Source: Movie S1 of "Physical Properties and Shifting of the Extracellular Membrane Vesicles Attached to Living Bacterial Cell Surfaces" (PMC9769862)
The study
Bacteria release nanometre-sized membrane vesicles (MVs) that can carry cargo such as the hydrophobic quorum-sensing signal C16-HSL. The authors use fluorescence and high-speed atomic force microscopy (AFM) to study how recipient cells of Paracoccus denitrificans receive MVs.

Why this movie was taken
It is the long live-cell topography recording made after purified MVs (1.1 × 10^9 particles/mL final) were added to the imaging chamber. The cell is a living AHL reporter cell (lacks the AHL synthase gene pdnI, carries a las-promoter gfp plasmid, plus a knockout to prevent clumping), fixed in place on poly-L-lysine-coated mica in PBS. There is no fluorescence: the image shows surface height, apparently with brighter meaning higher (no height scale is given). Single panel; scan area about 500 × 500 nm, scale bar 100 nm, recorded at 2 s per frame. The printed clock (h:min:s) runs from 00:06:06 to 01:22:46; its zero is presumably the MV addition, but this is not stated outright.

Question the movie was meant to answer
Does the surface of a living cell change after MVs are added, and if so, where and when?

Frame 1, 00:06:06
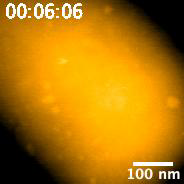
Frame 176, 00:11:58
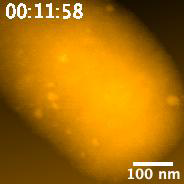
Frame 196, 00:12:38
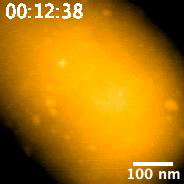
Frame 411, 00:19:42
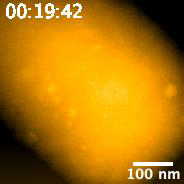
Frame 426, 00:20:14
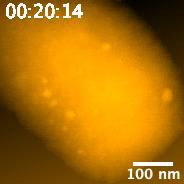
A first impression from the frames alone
More bumps appear than one-by-one diffusive docking of the added vesicles would readily supply. Frames: the visible patch goes from a few bumps to a knobbly surface with several tens, most only about 20-35 nm wide. Estimate (mine): at 1.1e9 particles/mL, perfect diffusive capture by a sphere of about 0.5 micrometre radius, with Stokes-Einstein diffusion for 30-100 nm particles, brings roughly 140-450 vesicles to a whole free cell in 77 min. That leaves only about 5-30 for a patch of about 0.2 square micrometres, before losses to the mica and to shading by the tip. Inference: many knobs may come from elsewhere, such as the cell's own blebbing, envelope remodelling, vesicles that fragment, small vesicles missed by the particle count, or stirring and sweeping by the scan. This bears directly on whether the added vesicles caused the roughening.

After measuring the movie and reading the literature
Bumps on one cell strain the vesicle count
On one filmed bacterium, bumps accumulated about as fast as or faster than ideal diffusion of the counted vesicles allows, most likely because the particle counter misses vesicles this small, though this was not tested directly.

What is untested comes first. One cell in one movie was counted, and none of the other three movies can repeat it. No small-vesicle recount, zero-dose movie or labelled AFM series is available, so cause is inferred.

Seen: this cell goes from nearly smooth to knobbly. At a strict threshold, bumps in about 0.14 um2 rise from 6 to 41; at a middle one, 11 to 52. Pits also rise at lower thresholds, so the strict count is safest. Nothing is gained until 36-42 min, then 6.5-7.8 bumps/um2/min. Width stays near 21-23 nm. The paper plots the same curve in Fig. 3F.

The first reader's arithmetic is right: a perfect 0.5 um sphere would bring 7-27 vesicles to the patch, against a gain of 35-41. But the ideal flux per area doubles for a 0.25 um lobe, which is nearer this cell's shape. Then the total fits and only the late rate exceeds the limit, by 1.3-2.2 fold. The shortage becomes serious only if sticky mica and neighbours compete, as is likely: a still, absorbing floor would get 0.34/um2. So "more than diffusion would readily supply" stands; "more than it could supply" does not.

The likeliest reason is ordinary. The dose was counted by NanoSight, which reaches about 50 nm for cellular vesicles and has missed 20-60 nm material, while these vesicles are about 25 nm by AFM. The stated signal load, 1.1e5 molecules per counted particle, also published in 2017, cannot fit a 25-nm vesicle with about 5,000 lipid places, although it could fit a few large ones. At a tenfold lower dose, 76 vesicles on 9 cells make about 53/um2, 2.7-5 times the ideal limit. I put undercounting at 0.55.

Scan damage is unlikely: one no-vesicle cell showed no such bumps through 60 min. The C16-HSL control, 3 of 3 cells, stops at 30 min, before the rise here begins, and one of three no-vesicle cells looks mildly textured.

Two things do not fit simple docking at the stated dose. Labelled vesicles bind other cells within minutes, and other cells bear bumps at 30 min, so the lag here is unexplained. And 13 of 25 late bumps took at least 4 min to rise, against 2 of 39 artificial steps, while 12 of 25 rose faster. Crowding could cause this, so in-place growth gets 0.14.

New here is the supply budget and the rise-time measurement, not the bumps or their count.

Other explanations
A. Stated count adequate, near-ideal capture by a small lobe, with mixing or scan convection: 0.22. For: 9 uL was exchanged in a 54 uL chamber during imaging; total gain is within the ideal limit at 0.25 um radius. Against: it needs almost no competition from poly-lysine mica and neighbouring cells. The chamber holds about 5.9e7 counted particles, used up by about 0.2 mm2 at 300/um2 (inference). At low dose, cells incubated unscanned are still 2.7-5 fold over.
B. Recipient's own blebbing or envelope response: 0.13. For: late onset; 13 of 25 slow rises against 2 of 39 steps. Against: 12 of 25 rises are faster; the no-MV cell scanned 60 min shows no such bumps (1 cell, stills); 3 of 3 C16-HSL cells lack them at 30 min, but that ends before the 36-42 min onset. One of 3 no-MV cells in Fig. S3C looks mildly textured, a small point in favour.
C. Vesicles fragment on landing: 0.06. On-cell sizes are smaller and narrower than on mica (Fig. 3G); no splitting was identified, nor systematically searched for.
D. Tip or display artefact: 0.04. Against: stable width, stable early bumps, separate onsets.

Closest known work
Nearest, PMC9769862 (source, opened): same movie, same count curve. Left as new: comparison with diffusive and chamber supply, and the rise-time measurement.
PMC5437348 (opened, passages): same species; about 1.1e5 C16-HSL per MV, read as enough to trigger one cell. Left as new: that this number does not fit a 25-nm vesicle.
PMC3280380 (opened, passages): NTA floor near 50 nm and missed 20-60 nm material. Same counting bias; placental vesicles, not bacterial.
PMC10037094 (opened, passages): review of single MVs and AFM in this species; no supply budget in the passages read.
PMC10606555 (opened, passages): bacterial vesicle quantification; passages found do not address small-size loss.
PMC8023330, PMC11080698, PMC3760651, PMC9298688: search openings only.

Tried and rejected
Tip blunting or double tip: no support. Constant-rate arrival from time zero: rejected for this movie, the hinge fit leaving 16-24% of a line's squared error. Drift as the whole cause of slow rises: registration correlation 1st percentile 0.78, and 37 of 39 injected steps rose in under 4 min. First sigmoid rise-time fit dropped for duplicate sites and drifting baselines. Threshold 2 counts not used because of a high floor (about 39 at the start). The stronger wording of my first draft (2-4 fold excess) is withdrawn because it depended on a 0.5 um radius.

